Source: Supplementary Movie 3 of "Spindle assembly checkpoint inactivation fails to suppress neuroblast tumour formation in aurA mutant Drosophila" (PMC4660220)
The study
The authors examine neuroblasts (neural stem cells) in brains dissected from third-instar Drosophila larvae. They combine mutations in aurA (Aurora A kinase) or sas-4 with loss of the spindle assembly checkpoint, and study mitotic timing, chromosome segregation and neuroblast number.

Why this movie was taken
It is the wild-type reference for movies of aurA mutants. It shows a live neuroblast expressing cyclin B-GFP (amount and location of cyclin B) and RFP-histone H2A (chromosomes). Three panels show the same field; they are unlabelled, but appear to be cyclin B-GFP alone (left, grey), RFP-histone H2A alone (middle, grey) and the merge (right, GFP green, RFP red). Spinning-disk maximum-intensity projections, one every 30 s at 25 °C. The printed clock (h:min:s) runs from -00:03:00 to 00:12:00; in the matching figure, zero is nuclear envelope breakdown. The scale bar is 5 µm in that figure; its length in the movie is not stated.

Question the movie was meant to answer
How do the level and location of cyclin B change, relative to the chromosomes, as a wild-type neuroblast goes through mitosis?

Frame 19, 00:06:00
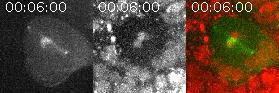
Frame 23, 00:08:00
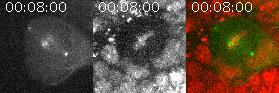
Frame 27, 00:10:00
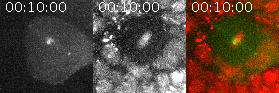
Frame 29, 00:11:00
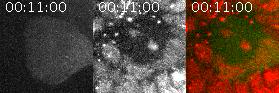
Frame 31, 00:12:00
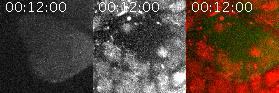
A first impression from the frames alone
Sisters separate while much cytoplasmic cyclin B remains, just as the bound pool is lost. Frames: the compact plate core is bright at 00:10:00 and almost gone at 00:10:30, the same interval in which the histone bar widens into two sets. The remaining polar signal also becomes undetectable. Diffuse cytoplasmic signal is still clear at 00:11:00 and keeps falling to 00:12:00. Established: APC/C destroys cyclin B and securin, and anaphase normally follows substantial cyclin B loss. Inference: the spindle- and plate-bound pool, rather than the cell total, may set the local Cdk1 drop at anaphase onset. The abrupt loss could equally be release when tension on the sisters falls, making it a consequence of separation.

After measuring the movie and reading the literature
Spindle cyclin B is lost as chromosomes separate
In one normal fly neural stem cell the cyclin B on the spindle and chromosomes is lost within half a minute of chromosome separation while more diffuse cyclin B remains, a two-step loss already described in this cell type, but in three aurA-mutant cells most of the diffuse cyclin B had already gone by then.

The case against a general claim comes first. 'Much cytoplasmic cyclin B remains when sisters separate' holds in 1 of 4 cells examined, the wild-type one. In three aurA-mutant cells only 0.19-0.26 of the early-mitosis cytoplasmic signal was left, which meets the first reader's own refuter. No perturbation, kinase sensor or faster imaging exists here, so cause cannot be tested.

In the wild-type cell the observation stands. The histone bar widens from 1.8 to 4.2 pixels between 10:00 and 10:30. In that same 30 s the plate focus falls from 0.92 to 0.24 of its peak, and by 11:00 it matches blank positions. Diffuse signal is still 0.53-0.92 of its reference, depending on floor and reference, then falls faster. Bleaching is not the reason, since one neighbour is flat. Another neighbour does fall by more than half as much as the cytoplasm and the ring is uneven, so neighbouring light probably affects the number. The focus also narrows for two minutes beforehand, losing 40% of its summed excess, although its peak stays bright.

The mutants separate two things that wild type confounds. In the hypomorph and the aurA null, cytoplasm fell first while the focus stayed at 0.66 and 0.98 of peak, and the focus then dropped as the plate opened. The paper's own anaphase frames still show that focus. This favours either release at separation or a protected pool destroyed last. In aurA mad2 the focus faded over four minutes and mostly before the masses moved apart, which points the other way. I put release at about 25% for the last step.

The source paper measured whole-cell GFP and does not discuss separate pools, though Fig 4a shows this cell in anaphase with diffuse GFP.

The wild-type pattern is in print. The nearest paper I opened describes biphasic cyclin B-GFP loss in neuroblasts, fast from centrosomes and spindle, slower from cytoplasm. A 2019 paper shows cyclin B degradation continuing in anaphase, but with the centrosomal pool lasting longest in S2 cells. The 1999 embryo paper could not be opened.

What remains new is small: a plate focus lost near separation despite different cytoplasmic levels, one cell per genotype, with floors that are not strictly comparable. It is worth checking in the unpublished stacks behind Fig 4, not worth asserting.

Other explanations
1. Bound cyclin B is released as sisters part (about 25% as main cause of the last step). For: in 3 of 4 cells the steep drop coincides with widening; in aurA null the focus stays 0.97-0.98 until 84:00 and falls to 0.88, 0.59, 0.24 as the plate thickens from 2.5 to 2.7, 3.4, 3.3 px; the paper labels 25:00 (hypomorph) and 1:25:00 (null) anaphase while the focus is 0.66 and 0.59. Against: in aurA mad2 (1 of 4) it falls from 0.88 (27:30) to 0.37 (31:00) before the masses move apart at about 33:00; in wild type the summed excess falls 40% first. The paper labels aurA mad2 anaphase at 31:30, with focus 0.26, so even that case depends on how onset is called.
2. Neighbour or out-of-focus light inflates the wild-type remainder (about 50% for inflating it, 15% for making all of it). For: touching GFP-positive cells, uneven ring, falling lower neighbour. Against: ring fall after 10:30 exceeds that of either neighbour.
3. All pools fall in parallel (about 10% in wild type). Against: 0.24 focus against 0.53 cytoplasm at 10:30. The integrated mutant curves run close together in hypomorph and null.
4. Bleaching, focus or display scaling (<5%): right neighbour and background flat.

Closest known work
Nearest opened: PMC5007356 (Meghini 2016). Larval neuroblasts with cyclin B-GFP: 'biphasic' loss, centrosomes and spindle fast, cytoplasm later and slower. Same cell type and conclusion as the wild-type cell here; differs in an Spd2-rescue background and in plotting the centrosome, not the plate focus. Its Supplementary Fig 11 was not viewed. What is left: the plate focus timed against separation, and the low cytoplasmic remainder in aurA cells.
PMC6706241 (opened; Afonso 2019): cyclin B is still degraded in anaphase; endogenous cytoplasmic cyclin B in follicle cells is detectable until about 4 min after onset. Differs: in S2 cells the centrosomal pool lasts longest.
PMC1171302 (Huang & Raff 1999): not available. From memory only: spindle pool lost from poles to equator, then anaphase, then cytoplasmic loss.
PMC2173543 (Raff 2002): not available; the spindle-first, cytoplasm-later model is cited to it in PMC5007356.
Two searches for a chromosome-bound pool that outlasts cytoplasmic cyclin B returned no match in titles or openings; those papers were not opened.

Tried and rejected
My earlier statement that bound-before-cytoplasm repeats in 3 of 3 mutants is withdrawn: a check gave bound 0.25 against cytoplasm 0.22 at onset in the hypomorph, and the local-background test shows cytoplasm falling first in two mutants. I also withdraw that the null focus dims before the split; it dims with it. A firm cytoplasmic fraction was rejected (0.53-0.92 by floor and reference). Integrated bound curves are affected by neighbours and spindle movement. Automatic component counts are unreliable late (faint second set; neighbour nuclei enter), so separation frames (10:30; 25:30; 32:30; 85:30) combine spread and eye and carry about ±0.5 min, more in aurA mad2. Mutant fractions use the last three frames as floor, wild type a still-falling last frame, so the two are not strictly comparable; a lower true floor would raise the wild-type value.

